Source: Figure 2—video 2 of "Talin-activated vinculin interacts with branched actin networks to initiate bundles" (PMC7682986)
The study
The authors use purified proteins, without cells, to test how full-length human vinculin, activated by the talin fragment VBS1, interacts with actin networks of different organization.

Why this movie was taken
It belongs to experiments on how actin organization affects vinculin. Dots arranged in a ring are printed on protein-repellent glass and coated with WASP pWA, which activates the Arp2/3 complex, so that actin nucleates on the dots; profilin limits nucleation in solution, and capping protein is left out. The mix has 0.8 µM labelled actin, 130 nM Arp2/3 complex, 2.5 µM profilin and 500 nM VBS1-activated, Alexa-488-labelled vinculin (the caption omits the word vinculin; the panel label supplies it). A companion movie shows actin without vinculin. Two panels show the same ring: left, actin (cyan); right, full-length (FL) vinculin (green). Widefield fluorescence; printed clock 0 to 66 min. The methods say imaging started after 15 min, so 0 may not be the start of polymerization. Scale bar 10 µm.

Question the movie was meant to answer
How are actin filaments arranged on and around the dots over time with activated vinculin present, and where is vinculin relative to actin?

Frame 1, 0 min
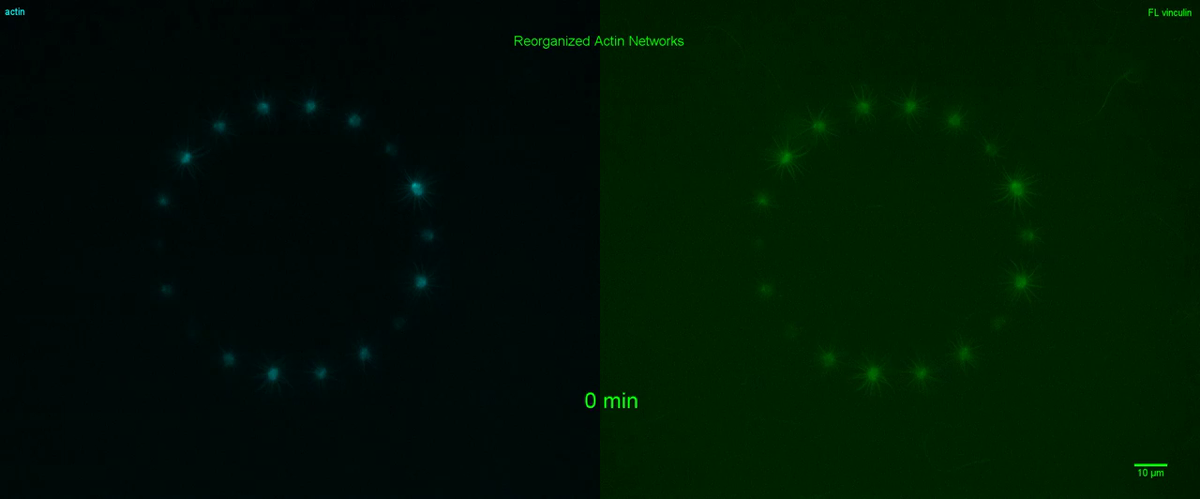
This is a reconstituted actin system without cells. On each printed dot, pWA activates the Arp2/3 complex, which nucleates branches from the sides of existing filaments, while profilin suppresses nucleation in solution. With no capping protein, barbed ends should keep elongating, so filaments can outgrow the dense branched mesh and, from neighbouring dots, eventually meet. Full-length vinculin normally holds its actin-binding tail against its head. VBS1 binds the head and frees the tail, which in other work binds filament sides and bundles them. The experiment asks whether active vinculin reorganizes these networks, and whether it favours the branched mesh or the filaments leaving it.

Assembly is already under way: actin is concentrated on most dots, very unevenly, and the densest ones carry short radial fibres a few micrometres long. Nucleation has therefore probably started at different times or strengths from dot to dot. The fibres end well short of neighbouring dots, so the networks are still separate asters. Vinculin is already on both the dots and their fibres, above a diffuse background that is probably largely unbound protein. Whether each fibre is a single filament or a small bundle cannot be resolved here. A faint vinculin-positive strand outside the ring suggests that a little actin also assembles off the pattern.

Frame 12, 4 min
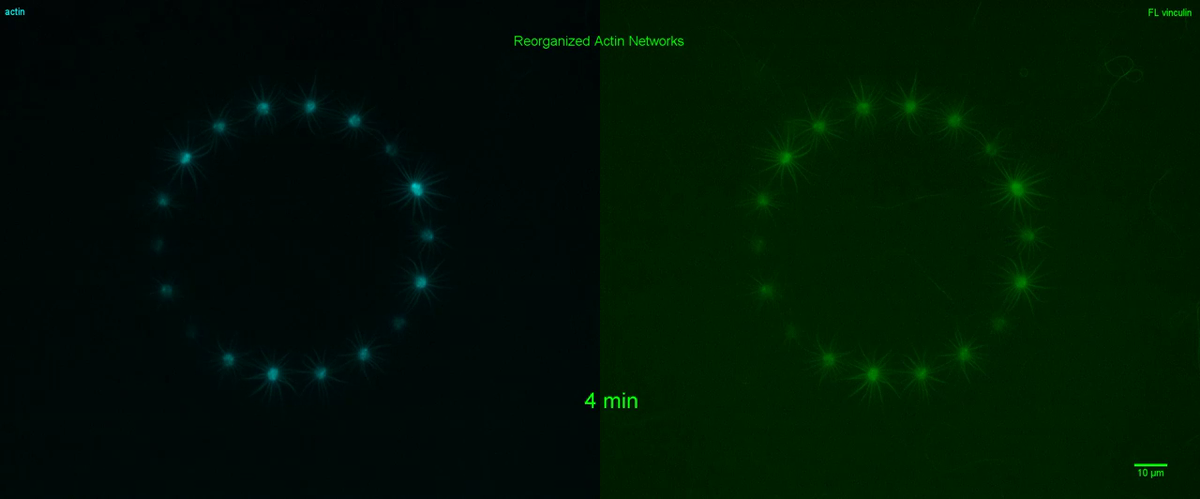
Actin elongation now dominates. The longest fibres have gone from about 8 to 11 µm, measured from the dot centre, roughly 0.7 µm per minute, a plausible speed for uncapped barbed ends fed by under 1 µM actin. The dots themselves also gain actin, so branching probably continues beneath. The weakest dots still carry few or no visible fibres, so the early differences in nucleation persist.

Some fibres curve across the gap to a neighbouring dot, especially along the upper part of the ring, so the asters are beginning to touch. Whether the fibres actually join, and with what polarity, is unresolved.

Vinculin follows the lengthening fibres as well as the dots, as expected if it binds new filament sides. The discrete, fairly straight spokes could be small vinculin-crosslinked bundles, but that needs the actin-only comparison. Outside the ring, the vinculin-positive strand has lengthened and curled into a loop, and other faint strands have appeared, so some actin is probably assembling off the pattern.

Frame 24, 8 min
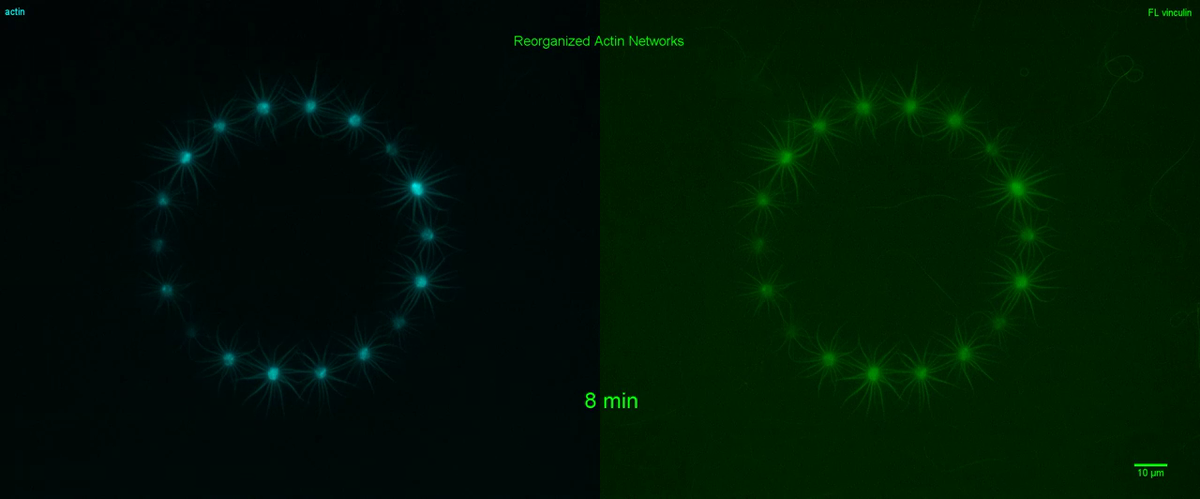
Actin elongation continues, and the fibres also gain mass. The longest spokes now reach about 15 µm from the dot centre, and a typical one about 12 µm, although faint tips make the gain since 4 min only roughly 1 µm per minute. They are clearly brighter along their length than at 4 min, so each probably now contains more filaments. Vinculin crosslinking could gather filaments this way, but so could continued nucleation feeding more filaments into the same paths.

With dots about 14 µm apart, fibres from neighbouring asters now overlap along much of the upper and lower arcs. Several bend where they approach or cross, suggesting contact, but I cannot tell whether they zip together. Moderately weak dots on the left now carry short fibres, so they lag rather than fail, while the weakest, at the lower left, remains nearly bare.

Vinculin still decorates dots and fibres alike, with no clear depletion from either. Its off-pattern strands have also lengthened, and some remain curved or looped. Thin ones now cross the ring's interior too, with no visible actin partner at this contrast.

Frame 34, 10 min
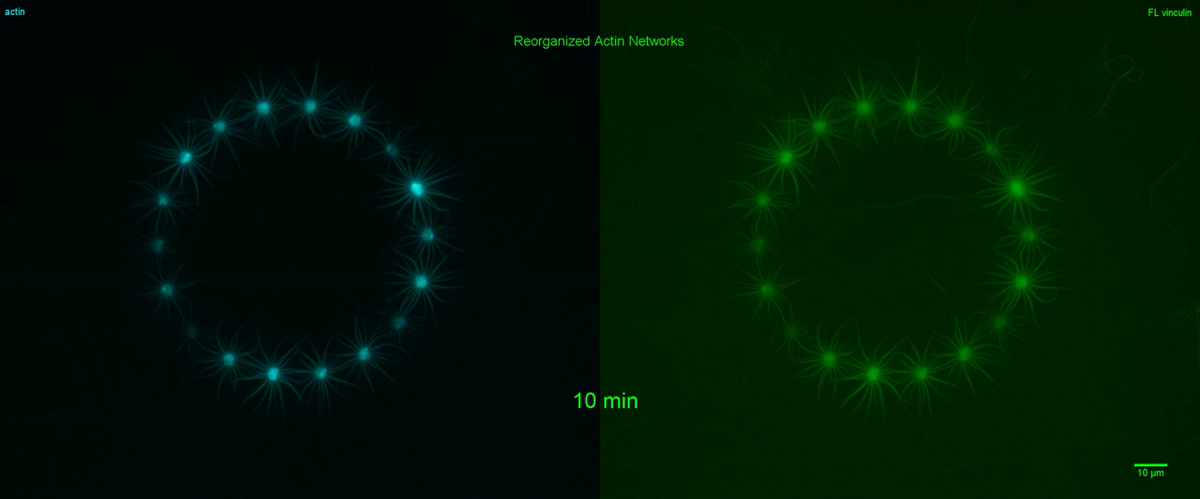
The same phase continues, with actin added to both dots and fibres. On the denser dots the fibres are modestly longer and brighter, and the dots themselves gain roughly 10% in two minutes, so branched assembly is probably still feeding the unbranched outgrowth. Actin fibres have not yet filled the ring's interior beyond their reach, consistent with nucleation remaining largely confined to the dots. A few faint vinculin-positive strands already cross it, without a clear actin counterpart at this contrast.

Between neighbouring dots, more fibres overlap or cross, and many are curved toward their ends. A single actin filament bends noticeably over about 10 µm, and tightly crosslinked bundles are stiffer, so the outer parts probably contain only a few filaments or loosely coupled ones. No thick cable has yet formed between asters, so contact has not produced obvious large-scale merging.

Vinculin still tracks both dots and lengthening fibres, without a clear preference. The weakest dots lag but are also filling and now carry short fibres, and the off-pattern strands change little.

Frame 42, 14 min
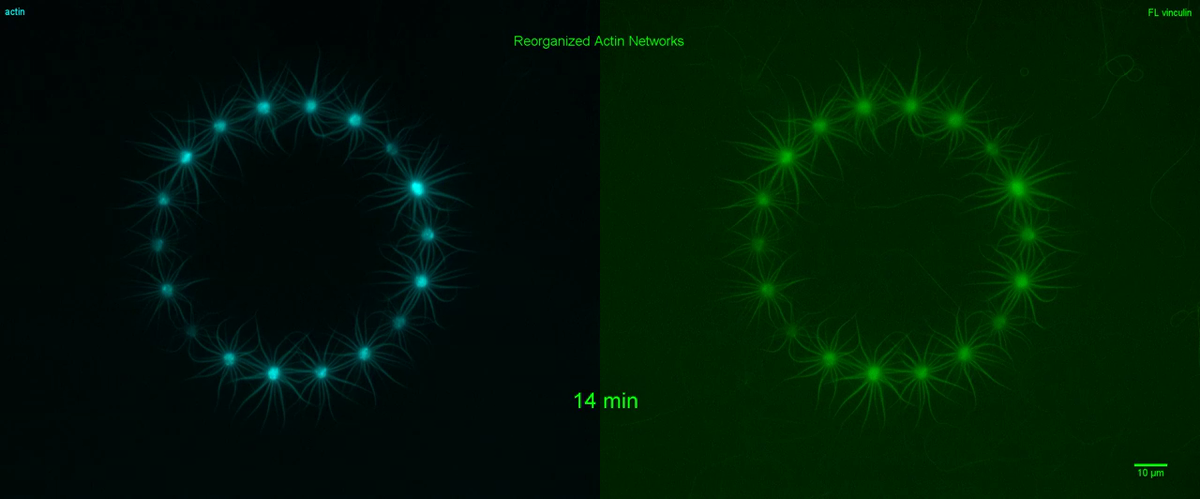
The asters both lengthen and thicken. Tracked fibres reach about 3 µm farther than at 10 min, close to 1 µm per minute, while the dots gain roughly a quarter to a third in actin. Filaments are therefore still elongating, and others are probably being added along existing paths, with vinculin occupying the new sides.

The first clear joining of two asters appears. Inside the lower left of the ring, a fibre from each of two neighbouring dots meets the other tip to tip, with a faint stretch just beginning beyond the meeting point. Both grew inward from their dots, so their filaments probably run roughly parallel there, which would suit crosslinking by vinculin, although contact alone does not prove it.

Many individual fibres keep their shape, including a hooked one curving between two upper dots. Single filaments free in solution would change shape by thermal bending within seconds, so these fibres are probably bundled, entangled or held near the surface. Along the lower arc, fibres from adjacent dots meet or cross, and the direct links between dots are clearer. These links could contain antiparallel filaments, but polarity is not visible.

The faint vinculin-positive strands in the interior persist almost unchanged.

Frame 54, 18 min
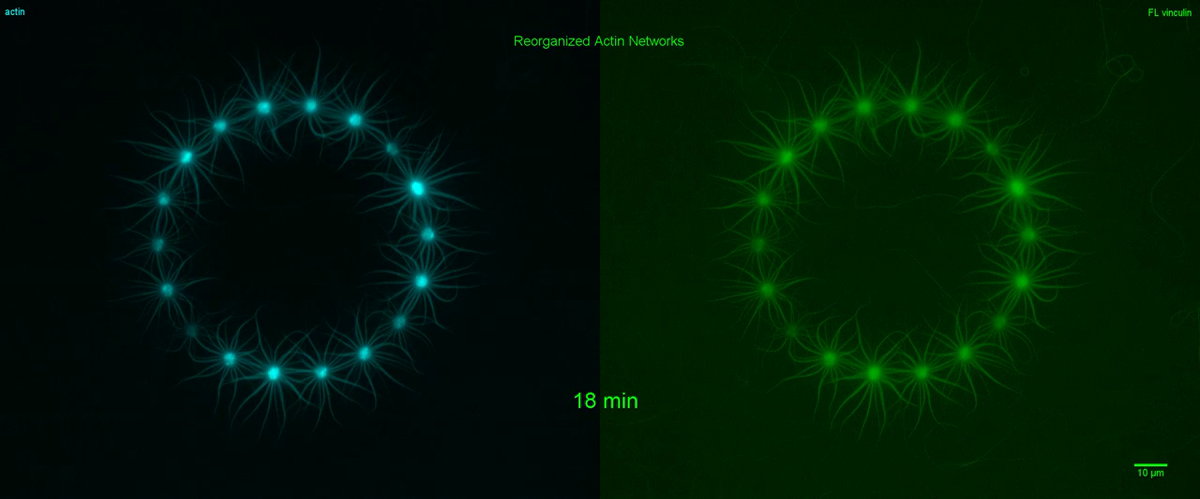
The asters keep spreading as well as thickening. Fibre ends that faded out at 14 min can now be followed roughly 2-5 µm farther, both outside the ring and into its interior. Part of that gain may be faint tips brightening into view, but it fits continued elongation at around 1 µm per minute, so monomer is probably not yet limiting. The dots also gain about 15% in actin, so assembly at the pattern continues alongside the outgrowth.

At the lower left, the two fibres that met at 14 min now continue inward as one shaft beyond their junction. Neighbouring asters can therefore share a bundle, probably because filaments from both elongate along the same path while vinculin holds them, though the holding is inferred.

As the fibres lengthen, their outer parts curve more and sweep across those of neighbouring asters. Bases stay straighter, probably because more filaments are packed there. The overlaps form a loose mesh along the ring, and direct links between lower dots persist without becoming a dominant cable.

Vinculin extends with the fibres, again without a clear preference over the dots. Its diffuse background is slightly fainter, but it also varies from image to image, so I would not read it as uptake.

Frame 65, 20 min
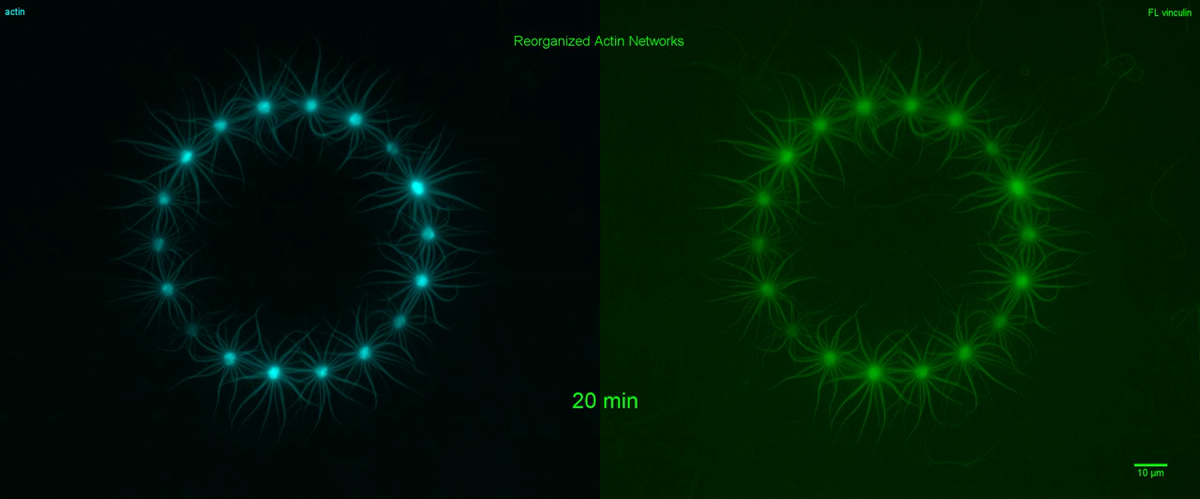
Growth continues quietly over these two minutes, with tracked tips gaining about 1 µm on average. That is near the limit of what can be followed in these faint ends, and actin is imaged slightly dimmer at 20 min, which hides faint tips and makes the dots look unchanged. The gain is compatible with elongation close to the earlier pace.

What stands out is the stability. The curved fibres reaching into the ring, and the hooked one between the two upper dots, keep nearly the same shape from moment to moment. At the lower left the junction between fibres of two dots stays where it formed, while the shaft beyond it gains actin. The shared bundle therefore grows by filaments added beyond and along it, with no visible zipping of its arms toward their dots.

With no motor in the mix, nothing would actively pull the asters together, so merging has to come from growth, diffusion and crosslinking. The persistent shapes again suggest fibres that are bundled, entangled or held near the surface.

Vinculin still coincides with the dots and fibres, and the weakest dots still lag.

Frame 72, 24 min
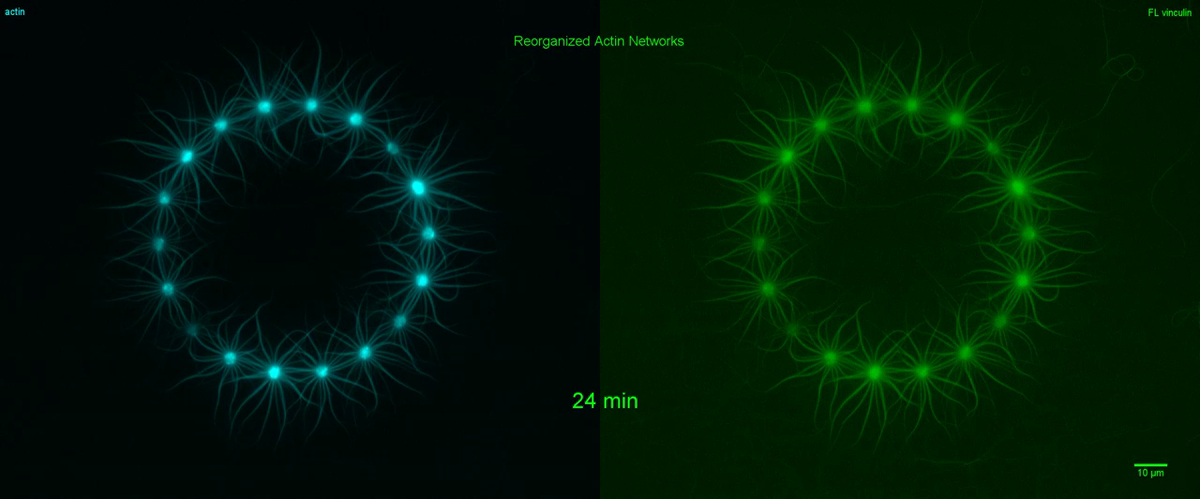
Elongation is still going. Actin fibres reach roughly 2-4 µm farther at many tips than at 20 min, most clearly above the upper dots and on the outer left and right sides. That is somewhat under 1 µm per minute, so growth may be slowing as actin monomer is used up, but the faint tips make this only a hint.

Most growth still extends existing paths: the hooked fibre and the curved fibres reaching into the ring keep their courses, and their shafts are more distinct. At the lower left, the shaft shared by two neighbouring dots nearly doubles in actin beyond its fixed junction. Outside the left of the ring, fibres from two adjacent dots likewise meet and continue together. Many crossings along the lower arc remain simple crossings, so contact merges some fibres and not others, perhaps depending on how nearly parallel they run.

Vinculin lengthens along the same fibres and still marks the dots. Its diffuse background rises and falls over this interval, without the steady decline that uptake onto actin would give. The off-pattern strands persist without obvious growth.

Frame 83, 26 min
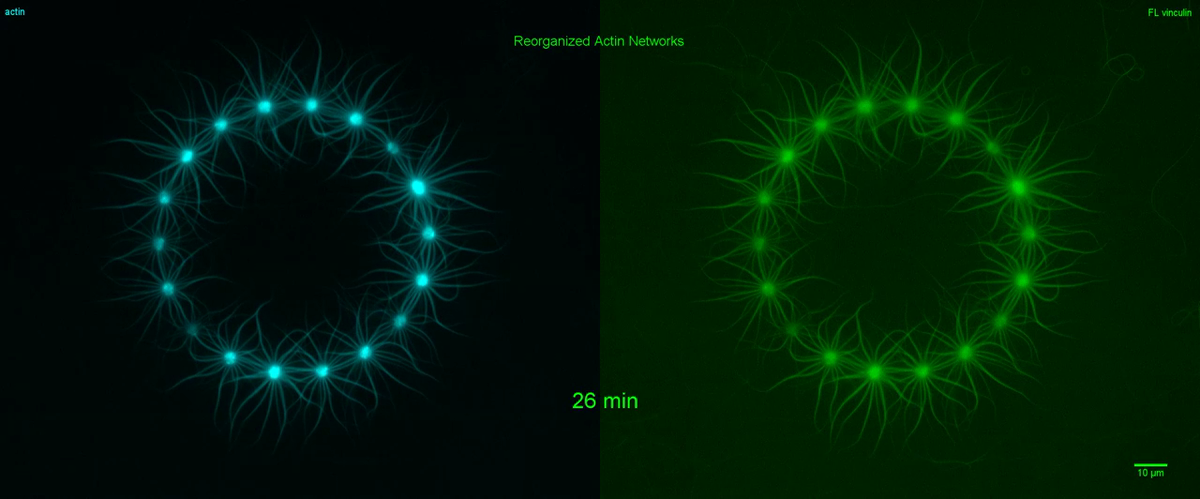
The asters keep elongating with no change in organization. At the outer left and right edges, faint actin tips reach about 1-2 µm farther than at 24 min. Over so short a step this cannot separate steady growth from slowing. Barbed ends typically add about 10 subunits per second per µM actin, so growth near 0.7 µm per minute would need only about 0.4 µM polymerizable actin above the critical concentration, and a good part of the pool could still be unused.

The fibres hold their courses almost exactly, including the hooked one and the crossings along the lower arc, with no visible zipping or sideways merging. The shaft shared by two dots at the lower left keeps its junction while lengthening and brightening. Crosslinking by vinculin, if it occurs, is therefore probably acting among filaments that share a path, whether they come from one dot or two.

Vinculin still follows actin on dots and fibres alike. The weakest dots keep gaining actin but have not caught up, and the faint interior strands persist without clear growth.

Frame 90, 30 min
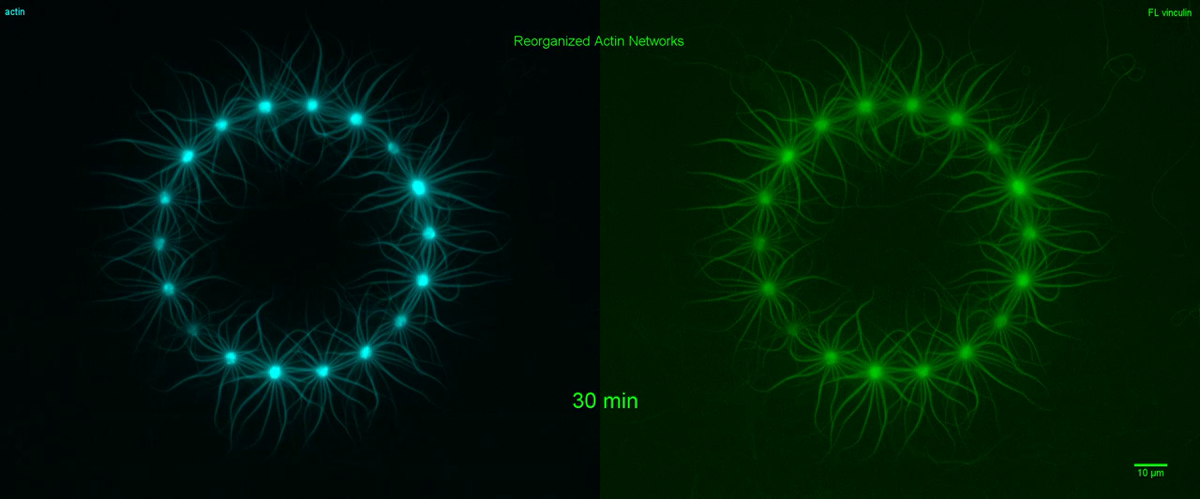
Actin keeps elongating along the same paths. Many faint tips reach about 2-4 µm farther than at 26 min, most clearly above the ring and on its outer left side. That is roughly 0.5-1 µm per minute, so barbed ends probably still have polymerizable actin, although tip visibility is too poor to show whether growth is slowing.

The fibres gain length without rearranging, and many crossings along the lower arc keep their geometry. Inside the lower left of the ring, the fork is a junction where bundles from two neighbouring dots run into one common shaft that extends toward the ring's centre. The shaft is now nearly as bright as the arms and its junction has not moved, so filaments from both asters probably extend along it together. Vinculin decorates both arms and the shaft, as expected if it crosslinks them, but this alone does not prove it. In the upper interior, fibres from dots on both sides are advancing toward the faint strand.

Actin and vinculin both dim at the end, vinculin on dots, fibres and background together, so this is probably an imaging fluctuation, not unbinding. Vinculin still follows actin on both structures, and the weakest dots still lag.

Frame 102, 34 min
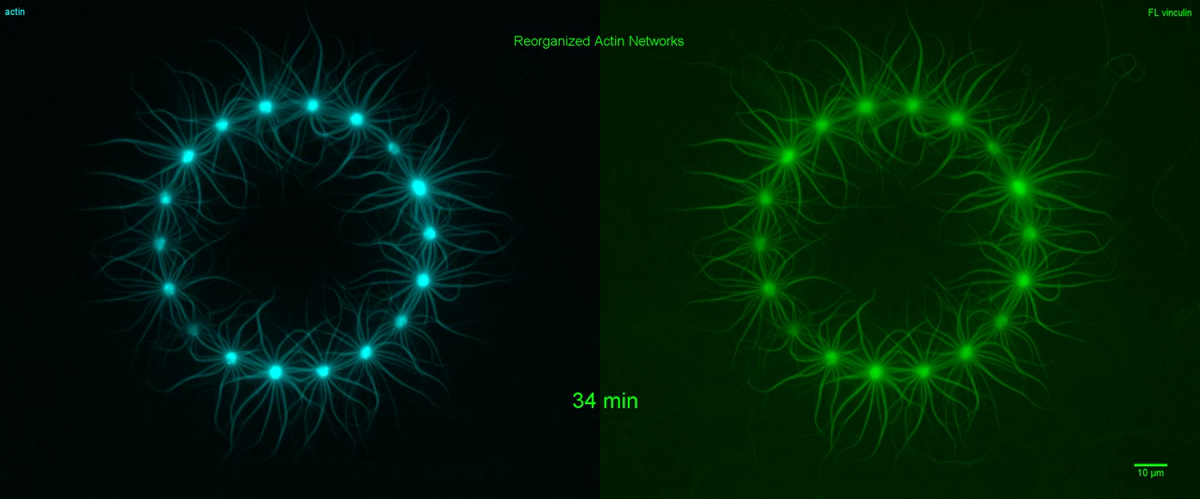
The asters keep elongating at their earlier mid-movie pace. Tracked actin tips reach about 2-4 µm farther than at 30 min, roughly 0.7-0.8 µm per minute, so barbed ends still have polymerizable actin.

In the upper interior, bundles from two sides now approach the faint vinculin-positive strand. One from the upper left has turned to run along it, and one from an upper right dot has grown to within a few micrometres of it. The strand, seen until now only through vinculin, begins to show a little actin. A vinculin-decorated filament lying in the way could capture and guide an incoming bundle, though steering by the surface would look similar.

At the lower left, the shaft shared by two dots thickens beyond a junction that does not move. Vinculin is not visibly zipping the arms back toward their dots, so the merged stretch grows mainly by addition of filaments. Many crossings along the lower arc persist without merging.

Vinculin brightens again on dots, fibres and background together, and actin brightens too. This supports reading the earlier dimming as an imaging fluctuation, not unbinding followed by rebinding. It still follows actin on both structures.

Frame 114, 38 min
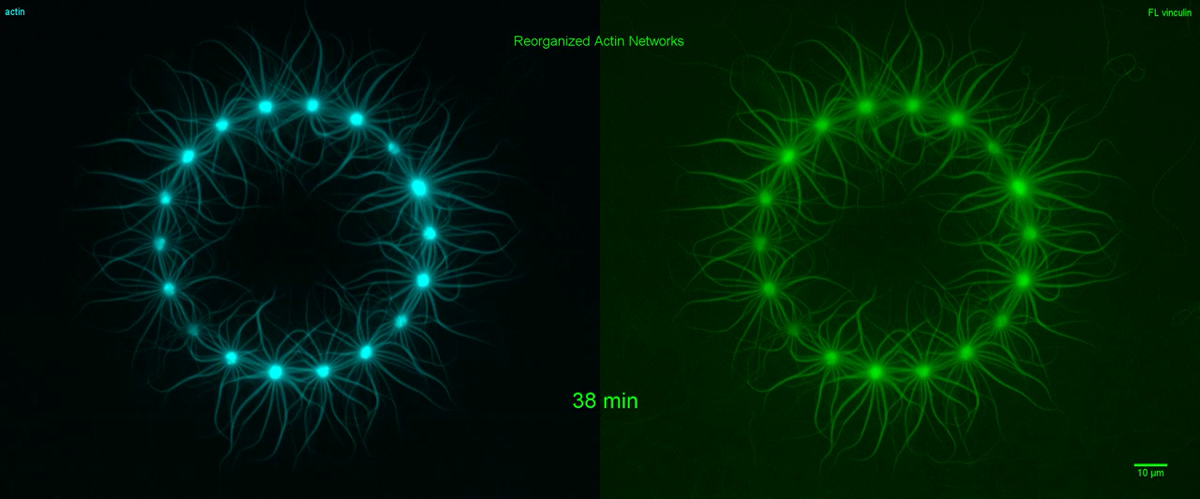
The asters keep growing outward while most of their layout stays fixed. Faint actin tips above the ring and at its outer left reach roughly 2-4 µm farther than at 34 min, about 0.7 µm per minute, so free barbed ends still have polymerizable actin. The weaker dots gain some 8-17% in actin, while the densest are too bright on this display to show any change.

Inside the right side of the ring, a fibre that bends back toward the dots is now easier to follow and holds its curve. A thick, tightly crosslinked bundle would resist so sharp a bend, so this outer stretch probably contains few or loosely coupled filaments, held in place by the surface or by neighbouring fibres.

In the upper interior, the bundle from an upper right dot meets fibres from a neighbouring upper dot in a V close to the faint strand, and the strand gains actin. At the lower left, the shared shaft still thickens at a fixed junction. Bundles from different dots are therefore joining along common paths, while many steep lower-arc crossings do not. Vinculin follows the lengthening fibres and remains on the dots, and the weakest dots still lag.

